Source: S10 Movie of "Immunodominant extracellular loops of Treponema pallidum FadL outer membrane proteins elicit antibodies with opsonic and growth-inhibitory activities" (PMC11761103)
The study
The authors display single extracellular loops of outer membrane proteins of the syphilis spirochete Treponema pallidum on a carrier protein (Pyrococcus furiosus thioredoxin, PfTrx), immunize rabbits and mice with them, and test what the resulting antisera do to live spirochetes.

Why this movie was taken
It belongs to the mouse antiserum tests in culture. T. pallidum (Nichols strain) was grown for seven days with Sf1Ep cottontail rabbit epithelial cells under low oxygen, with 5% pooled, heat-inactivated mouse antiserum against loop 4 (ECL4) of the outer membrane protein BamA on PfTrx. Companion movies show other mouse sera (normal, syphilitic, and against Tpp17 or TP0751). Spirochetes were harvested from the supernatant and, after trypsin, from the cells; which fraction is shown is not stated. This is darkfield microscopy: one grey panel, no stain or fluorescent marker, objects that scatter light look bright. Frame interval, duration and scale are not given.

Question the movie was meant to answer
What do the spirochetes look like, how do they behave, and what else is in the field after seven days with this antiserum?

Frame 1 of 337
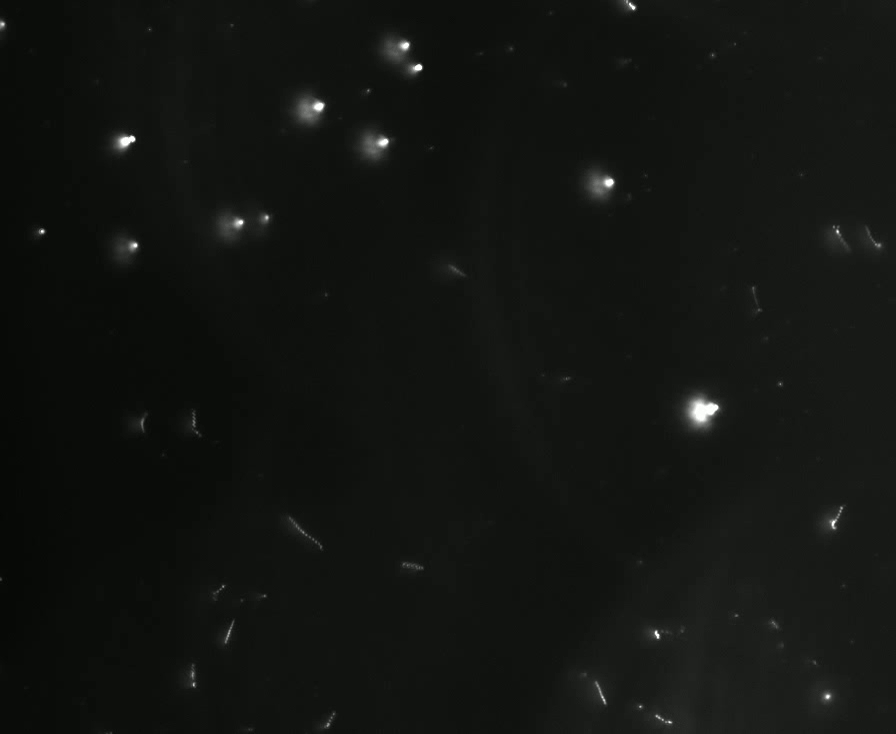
The spirochete *Treponema pallidum* is a thin helical cell driven by flagella that lie in the periplasm, between its peptidoglycan-covered inner membrane and a fragile outer membrane. When these flagella rotate, the whole body spins and flexes. The outer membrane displays few proteins. One of them is BamA, the barrel that inserts other barrels into the membrane, and its ECL4 loop is exposed to antibody. In culture the spirochetes depend on Sf1Ep cells for attachment and multiplication. The experiment asks whether seven days of anti-ECL4 antibody harms them. Because the serum was heat-inactivated, classical complement killing is not expected, so any damage would probably come from antibody binding itself, through blocked BamA function or a destabilized envelope.

Spirochetes are still present, mostly as separate cells, and several keep regular coils, seen as rows of bright beads where successive turns scatter light. Others look short, bent or knobbed at one end. The knobs could be outer membrane blebs, adherent debris, or an end turned out of focus. The much brighter compact bodies lack a helical form and are probably host-cell debris or aggregates, though clumped spirochetes cannot be excluded for the largest. One frame cannot show motility or viability, and nothing here yet attributes a defect to the antibody.

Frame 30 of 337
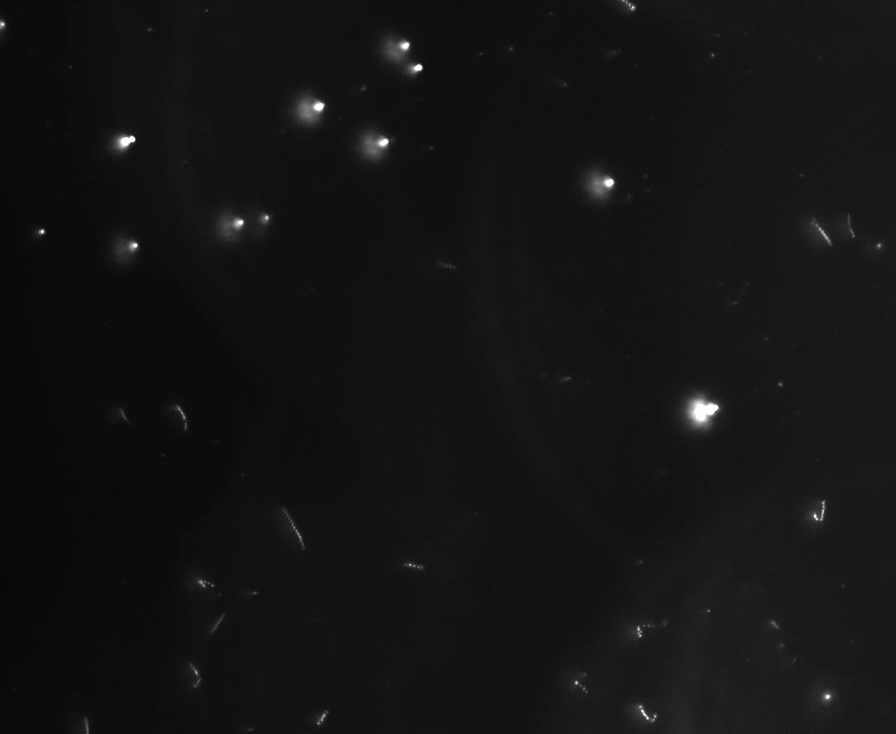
At least some spirochetes are still rotating after seven days with anti-ECL4. In the straight rod at lower left, the bright beads run along the body toward one end, by about four coil spacings over this interval, as the turns of a helix do when it spins about its axis. Periplasmic flagella probably drive this, though rolling in shear could also spin a cell. Other cells change shape: one at the right margin goes from nearly straight with a bright end to a sharp hook, and another near the lower left kinks. Flexing would do this, but a fixed bend tumbling or tilting could imitate it.

Their displacement is not evidence of swimming. Most free cells shift the same way by similar amounts, so fluid drift carries them. One coiled cell near the centre bottom stays in place, probably adhering to the glass, and its beads do not travel, so it shows no rotation. The compact bright bodies neither move nor change, as expected of stuck debris or aggregates.

One correction: the apparent knob on a spirochete at the upper right was a separate particle, left behind as the cell drifted away.

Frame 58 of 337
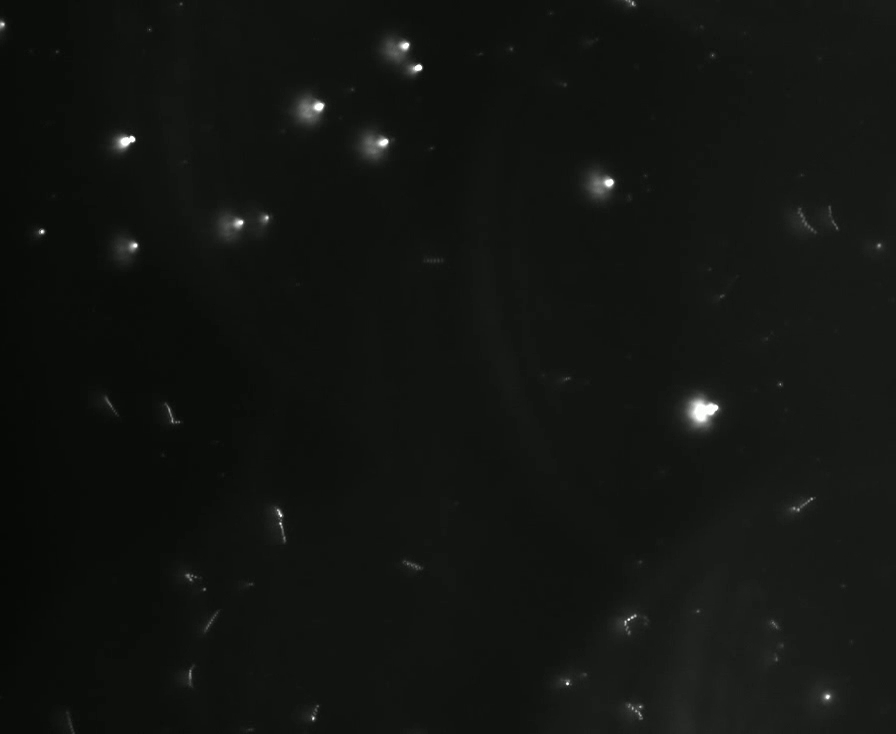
The free spirochetes keep flexing and rolling as they drift, and none visibly outruns its neighbours. The long straight cell at lower left bows, then kinks near its upper end, and one of the two parallel cells at upper right curves while its coils stay regular. Its neighbour, carried along by the same flow, changes much less. Such cell-by-cell differences favour bending driven by periplasmic flagella over passive tumbling, though they do not prove it. Motile *T. pallidum* is known to make little headway in thin fluid, so the lack of net swimming says little about antibody damage.

I should weaken one earlier example: the hooked cell at the right margin opens to a V and returns to a nearly straight rod with a bright end, as at the start. A fixed bend rolling in and out of the viewing plane could produce that cycle, without active flexing. No cell visibly lyses or clumps with another, and the cell at centre bottom stays anchored.

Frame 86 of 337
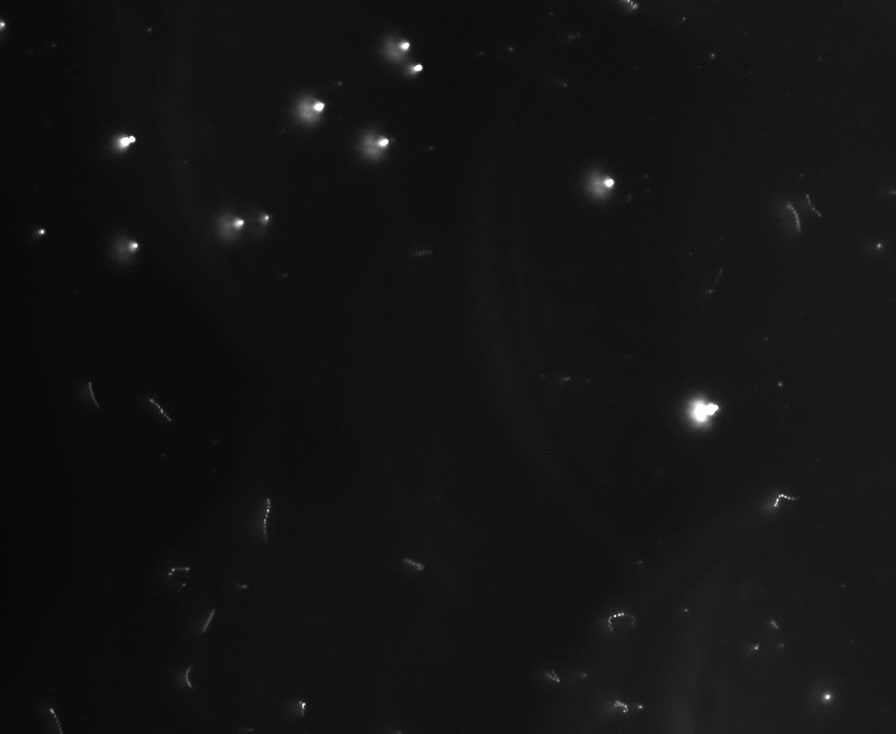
The drifting spirochetes keep bending, and the hooked cell at the right margin now gives better evidence that this is active. It goes from a rod with a bright end to a double-curved S, then folds into a sharp angle with beaded coils along both arms. A single fixed bend in one plane could not project as an S. I therefore put more weight on periplasmic flagella than in my last note, though a rigid, three-dimensionally bent cell could still imitate this. Its bright end also comes and goes, so it is probably coils seen steeply tilted and not an outer membrane bleb.

Other cells change in their own ways: the foot of a hooked cell at left straightens, the kinked cell below it loses its kink, and a bent cell at lower right opens into an arc.

Two cells at lower left barely shift while others drift, perhaps held at the glass or in slower fluid beside it. One of the paired cells gains slightly on its partner, which uneven flow could explain. No lysis is visible.

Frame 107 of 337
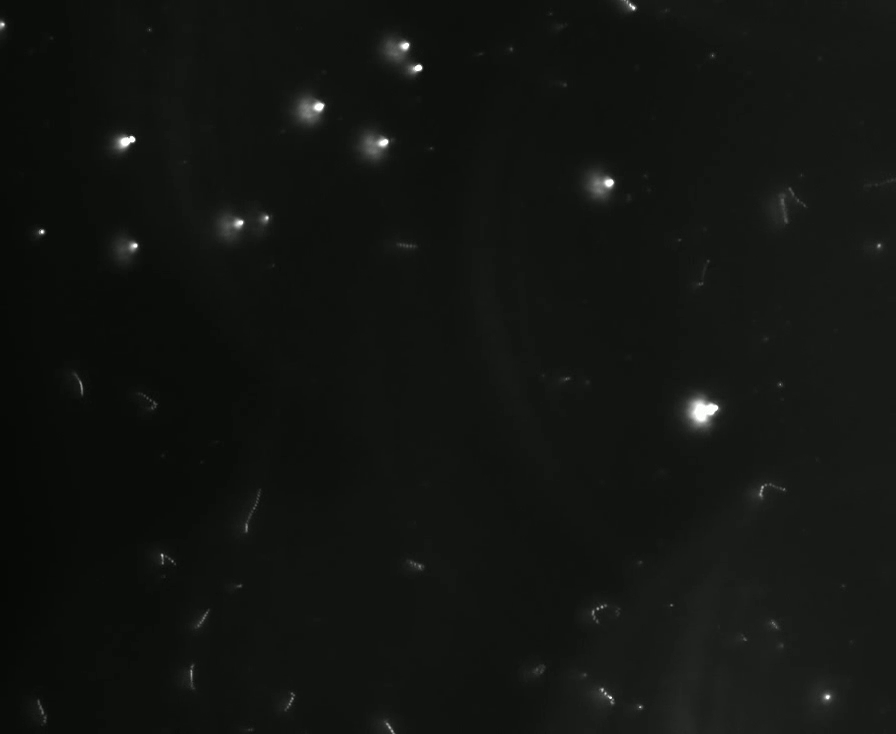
The spirochetes go on bending cell by cell, and the most informative is now one of the two lower-left cells that lag behind the drift. It straightens from a C to a nearly upright rod almost in place, so bulk transport does not explain the change. Rotating periplasmic flagella probably do, although a curved cell rolling edge-on would look similar.

Among the drifting cells, one at left folds one end into an L, a bracket-shaped cell closes into an inverted V, and a compact cell at lower right opens into a beaded rod, leaving a stationary particle behind. The hooked cell at the right margin is less telling: it rounds, tightens, then largely holds its hook, as a fixed bend also could.

The paired cells draw closer at their upper ends, but overlap at different depths could look the same, so I would not call this antibody agglutination. Regular coils persist and no cell visibly lyses, though intact coils do not rule out outer membrane damage.

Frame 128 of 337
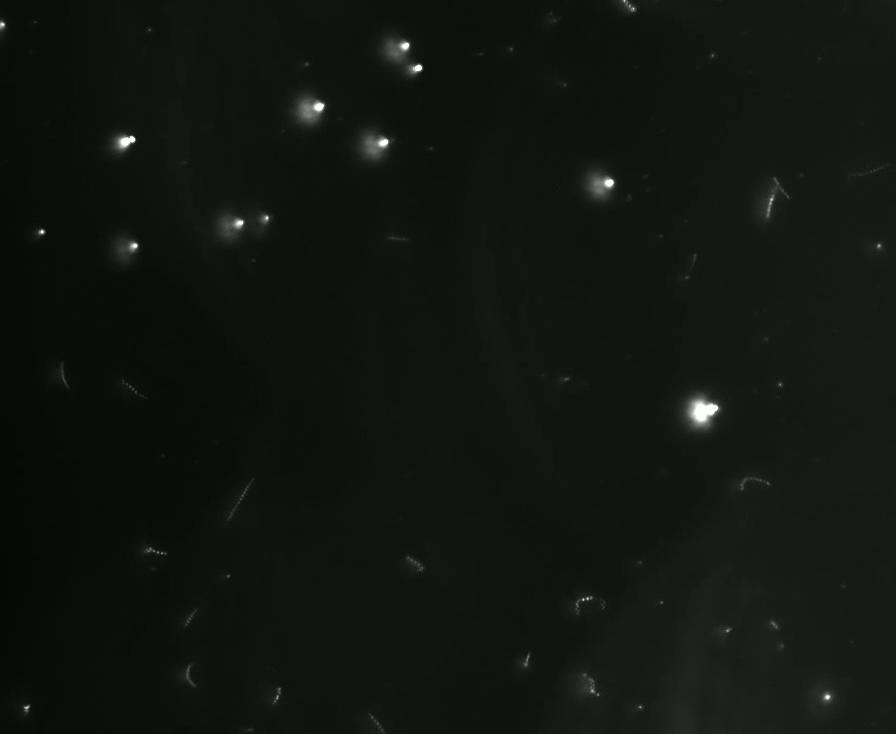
The spirochetes keep bending and rolling, and two cells at lower left now show axial rotation in opposite senses. In the long straight cell the beads run about three coil spacings toward its lower end, while in the shorter rod nearby they run toward its upper end, though both lie at similar angles in the same flow. A shared current should roll both the same way, so their own periplasmic flagella probably turn them.

At upper right, the longer of the paired cells bows, then straightens into a bright, evenly beaded rod, while its partner changes little. The longer cell's upper end now appears to meet its partner just below the tip. That could be adhesion, incomplete separation after division or overlap in projection, and one contact does not establish agglutination.

I should weaken my last example: the fixed lower-left cell bows into a C again in place, as a rigid arc rolling there also would. Elsewhere, the L-shaped cell at left opens into a beaded rod. The centre-bottom cell stays held near one end while its other end swings upward; its beads still do not travel, so the pivot may be passive. No cell visibly lyses.

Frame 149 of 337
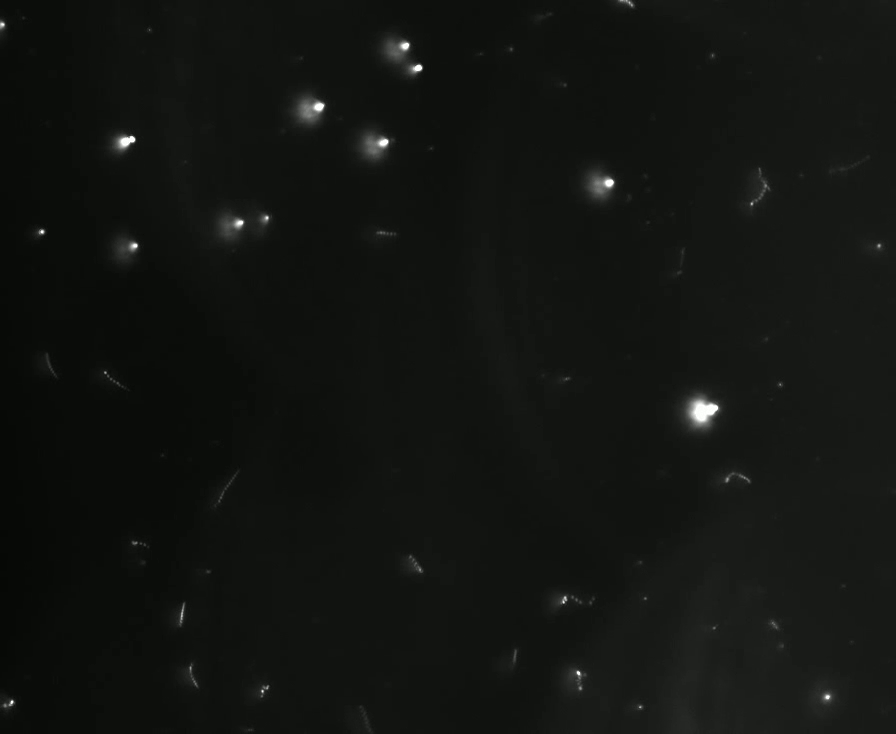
The spirochetes keep flexing while they drift, and the strongest sign is now the arch-shaped cell at lower right. It holds its arch for most of the interval, then quickly changes to a shallow S, as the arm toward the right margin swings from down to up while the other becomes bright and defocused. A rigid arch lying in one plane could not project as an S, so rotating periplasmic flagella probably bend the cylinder, though a stiff, three-dimensionally bent cell that rolls could mimic it. The hooked cell nearby mostly keeps its bend.

The paired cells have gone from meeting at their upper ends to crossing partway along their bodies, as a Y. This moving contact argues against the end-to-end division link I allowed earlier; overlap or loose, sliding adhesion fits better. They still drift together, so antibody cross-linking is neither shown nor excluded.

The lagging lower-left cell straightens, then bows again, which remains ambiguous. No cell visibly lyses.

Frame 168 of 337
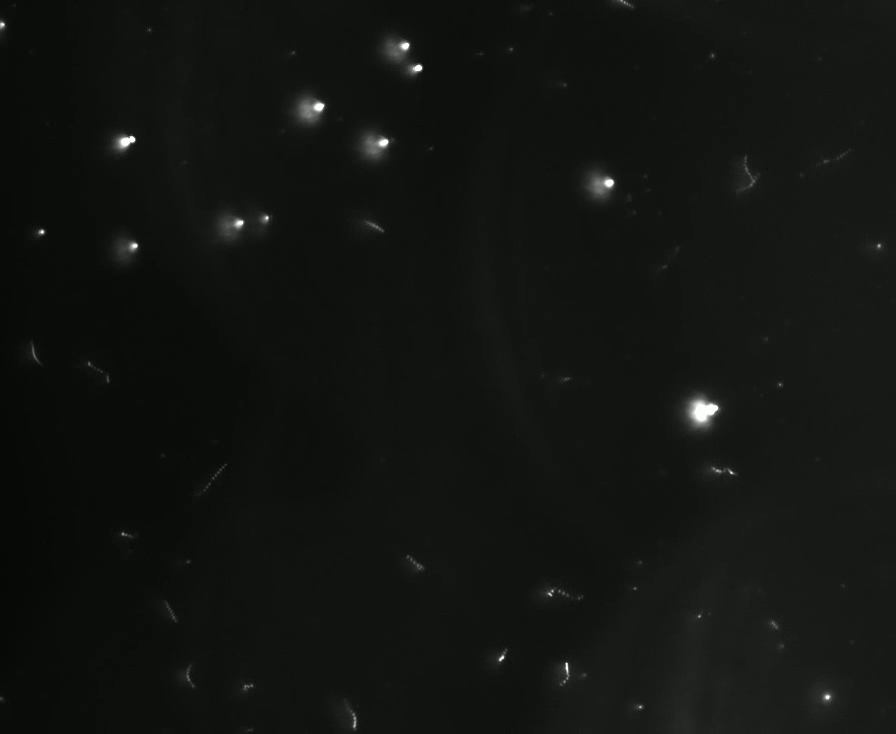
The spirochetes keep bending while the fluid carries them, and the hooked cell just below the largest bright body shows it well. It flattens from a hook into a beaded rod with a bright end, stays nearly straight for a while, then buckles into a shallow zigzag. Straightening alone could be a rigid hook turned edge-on, but the zigzag fits that poorly, so periplasmic flagella are probably still bending this cell. At left, a straight beaded cell gains a bent foot.

Small non-helical particles at lower right travel in the same direction and by about the same distance as nearby spirochetes, which strengthens the case that their displacement is drift. The lower-left bowed cell stays fixed, ending as a C. Its neighbour, the straight rod whose beads travel, now drifts with the rest and swings through upright, turning roughly 45°, so it is free of the glass.

The paired cells stay in contact as a fork while their arms change angle. One has slid along the other from near its upper end to its lower end, which suits a drifting overlap or loose contact and does not show agglutination. No lysis is visible.

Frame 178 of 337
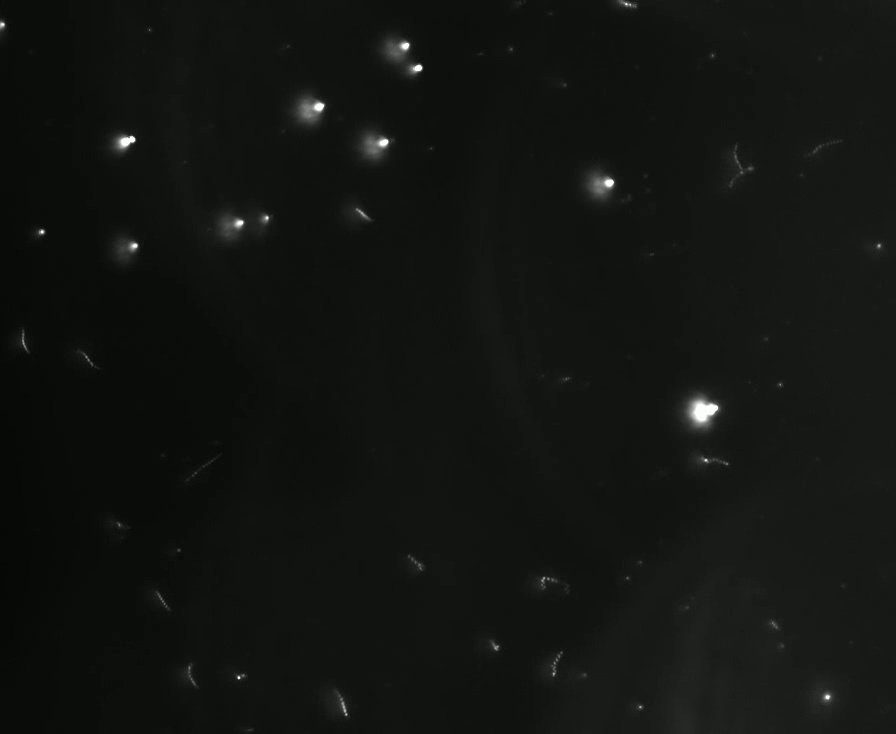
The spirochetes keep changing shape while they drift, and the cell just below the largest bright body does so fastest. Its zigzag quickly collapses into a short form with two bright spots, then reopens into a gently curved rod with one bright end. The spots are probably parts of the coil tilted steeply along the viewing axis, so the cell need not have shortened. Periplasmic flagella could drive this fold and release, but a stiff, bent cell rolling end-on could look much the same, so this cycle adds less than the zigzag did.

The arch-shaped cell at lower centre curls from its S back into much the same arch as before. That return suits a stiff, three-dimensionally bent cell rolling back and weakens it as an example of active bending. The lower-left rod gives firmer evidence: having turned to lie roughly along the drift, its beads still run toward the same end at a similar rate. Rolling in shear should depend on how the cell lies, so flagella probably spin it.

The paired cells spread from a fork into a Y but remain in contact as they drift. The cell at centre bottom stays anchored, and no cell visibly lyses.

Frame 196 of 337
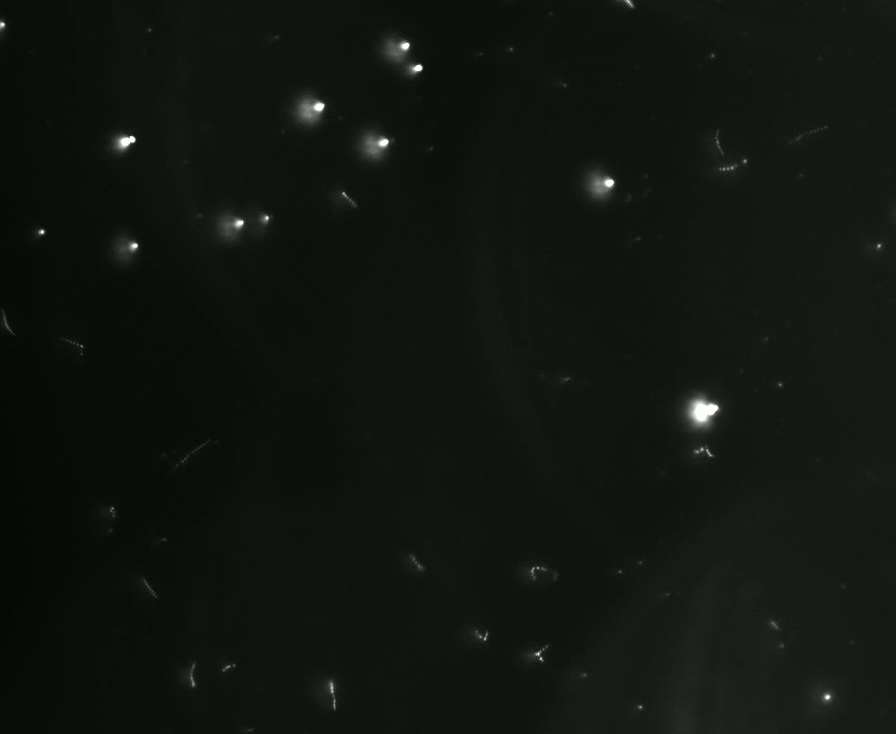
The spirochetes are still changing shape, and the cell just below the largest bright body again does so fastest. It straightens into a beaded rod, hooks, collapses to a compact bright spot, then reopens as a zigzag that folds into a small peaked form. A return to a zigzag rather than to the gentle curve that preceded the collapse favours active bending by periplasmic flagella, although a stiff, three-dimensionally bent cell rolling end-on remains possible. A second cell, at lower centre, straightens, bows, then folds sharply near its middle, while the arched cell above it holds its shape in much the same drift.

The paired cells now weaken my case for adhesion: the lower one swings nearly level and a narrow gap appears where the Y had joined. They may have separated, may only have overlapped, or may still touch through an out-of-focus end.

The centre-bottom cell stays anchored, the lower-left bowed cell still lags, and no cell visibly lyses.

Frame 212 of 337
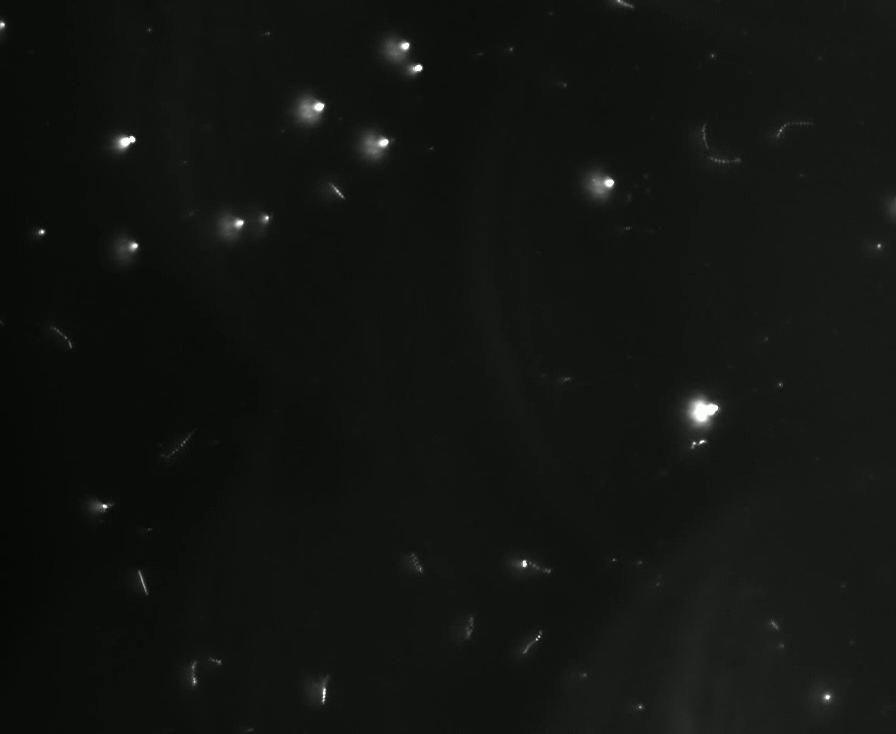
The spirochetes are still bending and rolling in the drift, and the clearest sequence is the sharply folded cell at lower centre. It shortens to a bright form, opens into a straight, evenly beaded rod, curls into a J, then relaxes to a shallow S. A planar fixed bend could not give all these outlines, so periplasmic flagella are probably reshaping the cylinder, although a stiff three-dimensional bend that rolls could still contribute. The arched cell just above changes less: it holds its arch, then one end condenses into a bright spot, more likely steeply tilted coils than an outer membrane bleb. The lone cell at upper right stays nearly straight, then quickly hooks.

The pair comes to lie as an L, but the gap between the two cells narrows only slightly and about two coil spacings stay dark between their facing ends. They now look like two separate cells drifting side by side, so their earlier contact was more likely overlap or a brief touch than a division link or stable adhesion. The anchored cell stays put, and no cell visibly lyses.

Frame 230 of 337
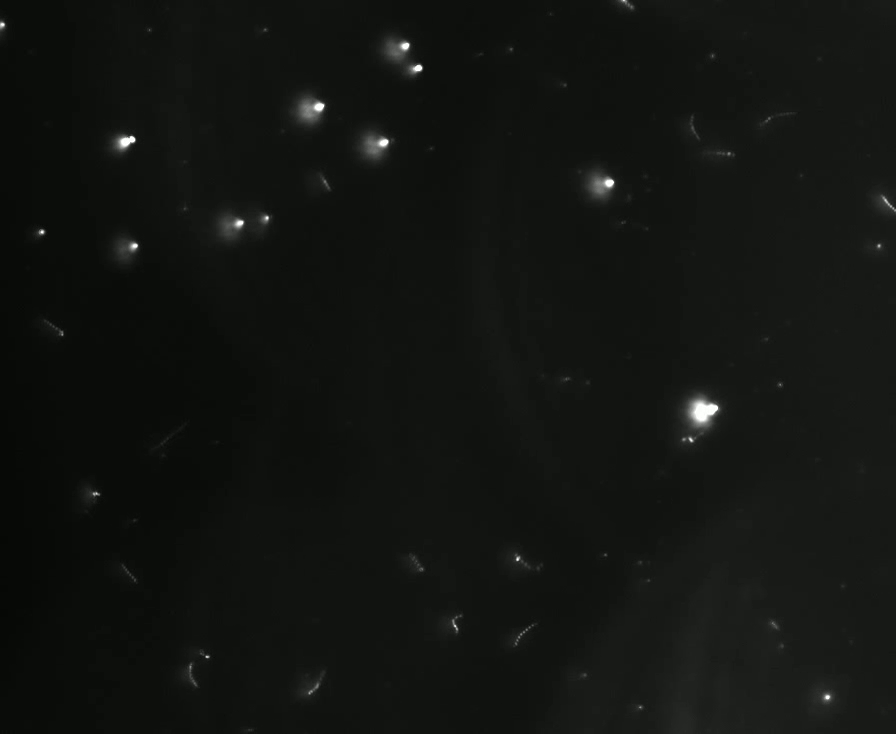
The spirochetes keep bending as they drift, and the lone cell at upper right now gives the fastest sequence. Its hook opens to a straight rod, re-forms as a curve, straightens, then bows shallowly again. Periplasmic flagella could drive such rapid cycling, though a hooked cell rolling edge-on could look similar. At lower centre, a previously defocused cell sharpens and folds into a tight zigzag while its neighbour relaxes from an S into an evenly beaded arc. The rod at lower left keeps its straight outline, but its beads advance by about two more coil spacings toward the same end, so a straight cell is still spinning, probably by its flagella.

The compact bright object drifting at left is the spirochete that earlier formed a bracket and an inverted V. It thins from a glaring spot into a small zigzag, so it is probably a folded cell seen steeply tilted, unlike the stationary bright bodies.

The pair keeps its L as the gap at the corner narrows slightly and then widens to more than three coil spacings, so an intact division link is unlikely. The anchored cell stays put, and no cell visibly lyses.

